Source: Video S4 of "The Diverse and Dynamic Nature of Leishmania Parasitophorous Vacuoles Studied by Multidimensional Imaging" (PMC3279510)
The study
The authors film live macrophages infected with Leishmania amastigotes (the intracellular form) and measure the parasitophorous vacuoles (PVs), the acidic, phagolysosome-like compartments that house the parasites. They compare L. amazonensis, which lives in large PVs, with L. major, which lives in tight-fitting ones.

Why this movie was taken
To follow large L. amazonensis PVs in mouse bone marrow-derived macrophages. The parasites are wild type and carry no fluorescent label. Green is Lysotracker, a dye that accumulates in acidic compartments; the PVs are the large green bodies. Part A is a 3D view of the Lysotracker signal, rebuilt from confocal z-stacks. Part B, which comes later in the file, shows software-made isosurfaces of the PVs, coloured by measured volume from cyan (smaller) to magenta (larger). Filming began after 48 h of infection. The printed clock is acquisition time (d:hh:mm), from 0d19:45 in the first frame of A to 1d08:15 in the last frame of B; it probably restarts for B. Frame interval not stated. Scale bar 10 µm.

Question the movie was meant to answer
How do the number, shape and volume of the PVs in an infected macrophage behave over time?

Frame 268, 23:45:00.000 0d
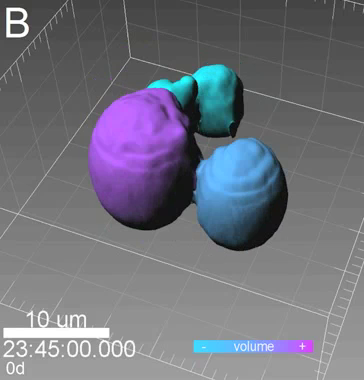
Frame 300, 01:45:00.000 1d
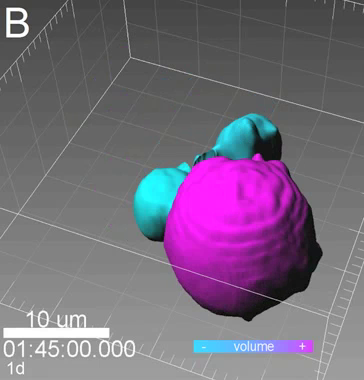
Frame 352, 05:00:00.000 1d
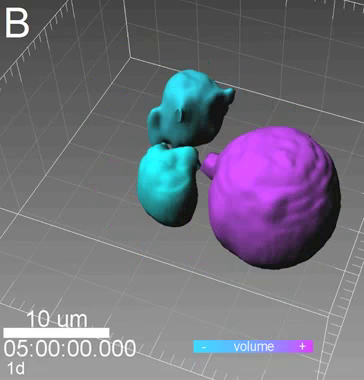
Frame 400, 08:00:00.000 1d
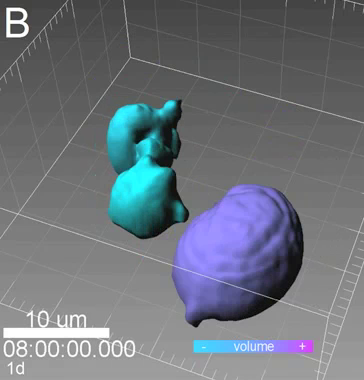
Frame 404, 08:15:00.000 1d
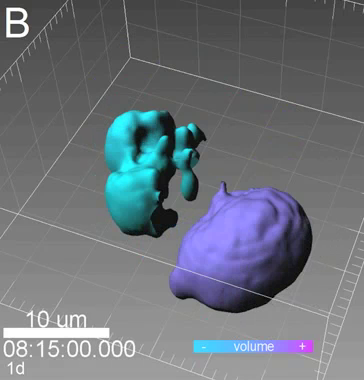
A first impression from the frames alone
The fused PV falls in measured volume below one of its own parents without fission. Seen: the giant PV saturates the volume scale until about 1d02:15, then slides to mid-scale by 08:00, below the position of the largest parent just before fusion. No daughter PV appears and the small PVs stay at the lowest rank. In A its projected outline remains about 11 by 13 µm, so volume and outline disagree. Inference: after fusion the PV may lose fluid and membrane and flatten in depth, as if PV size were regulated downward. Alternatively, dimming shrinks the thresholded surface.

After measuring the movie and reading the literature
Fused parasite vacuole shrinks; paper already reports it
After two large Leishmania vacuoles merge, the combined vacuole slowly shrinks over about eight hours, as the paper itself reports and plots, but fading dye exaggerates the loss, so whether it truly ends smaller than its larger parent cannot be told.

The tests that would settle the claim could not be run: there are no raw stacks, no depth sections and no membrane marker. Two results also went against it. The outline does not stay constant, and it does not fall clearly below that of the larger parent.

Large L. amazonensis vacuoles often merge in the infected macrophage. In this movie (one fusion, one cell) two of four vacuoles fuse between 23:45 and 00:00. The fused vacuole's volume colour then slides from hue 298-301, past its larger parent's 271, to 244-246, and no sizeable daughter appears. That part is confirmed.

Its outline shrinks as well. With a threshold at half its own brightness, the projected area falls from 140 to 116 µm²; with a fixed threshold, from 142 to 105. The larger parent measured 102 and 104. Meanwhile the dye fades by a quarter, in the small vacuoles too, though somewhat less. Video S1B shows that fading can mimic shrinkage: one vacuole's half-maximum area grows while its fixed-threshold area nearly halves. So the shrinkage is probably real but exaggerated. Whether the vacuole truly ends below its parent depends on its height, which is unseen.

The source paper already reports the finding: the fused vacuole 'unexpectedly recovered its initial dimensions 6 h after homotypic fusion'. Fig. 3D-E plots decline after 4 of 4 fusions in 3 cells. The panel matching this movie runs from about 1300 to 680 µm³, against a parent of 850. Ending below the larger parent is seen in only 2 of the 4.

Nor is fusion shown to be the cause. In Video S2, 2 of 3 vacuoles lose measured volume without fusing: vacuole c in Fig. 1D, and the right-hand one, whose hue goes from about 286 to 208. None of the three other movies opened (S1, S2, S3) shows a measured fusion.

Mechanism is untested. The authors propose compensatory membrane recycling. Macropinosome work shows that volume loss also needs ions and water to leave, but nothing here measures that. What is left as new is a measurement caution only, so the score is low.

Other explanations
1. Pure dimming/threshold artefact, true volume constant: about 0.1. For: -25% brightness here; in Video S1B a PV's half-maximum area grows 15107 to 24837 px while its fixed-threshold area falls 19241 to 10397, so the artefact can occur; small-PV surfaces become ragged late. Against: the normalised outline shrinks.
2. Shrinkage with loss of height, so that the PV truly ends below its larger parent: about 0.15. For: 680 plotted against 850; the outline loss does not account for all of the plotted volume loss. Against: normalised final outline 116 against parent 102; only 2 of 4 plotted fusions undershoot. Height is unseen.
3. Flattening in depth at near-constant volume: about 0.03. Against: it should widen the outline, which narrows.
4. Unseen fission or vesicle export as the main volume route: about 0.02. Against: no sizeable daughter; c and d flat in Fig. 3E. Small vesicles cannot be excluded.
Separate from these, on cause: PVs may shrink regardless of fusion (2 of 3 in S2), against which stands decline after 4 of 4 plotted fusions; no matched test exists.

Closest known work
PMC3279510 (opened; source, nearest): same cell, same decline, plotted. Left as new: only a caution about dimming and about undershoot.
PMC2998430 (passages read): same group, live fusion of L. amazonensis and L. major promastigote PVs; no later shrinkage in those passages.
PMC6594656 (passages read): the same kind of isosurface volume measurement; ATP6V0d2 and PV expansion; not post-fusion shrinkage.
PMC9203271 (passages read): macropinosome shrinkage in macrophages by ion efflux; states volume loss needs water flux; no parasites or fusion.
PMC7297907 (passages read): review of PV expansion; no post-fusion shrinkage in those passages.
PMC2562527 (abstract opening only): LYST/Beige limits PV expansion.

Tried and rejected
First segmentation merged neighbouring PVs; replaced by watershed, then by ellipse fits with window medians (79-91% of edge points kept). A check printed nothing and is not used. Hue used only for rank and timing (unnumbered, compressed colour bar). Sphere-like volumes from outlines (1177 at h 6.25, 905 at h 10.75) assume the unseen axis. Edge sharpness as a focus test was noisy, 0.037-0.060, without clear trend. Saturation rejected: core 112-154. My earlier statements that unfused PVs generally stay flat, and that the undershoot is probably only fading, were too strong and are withdrawn.

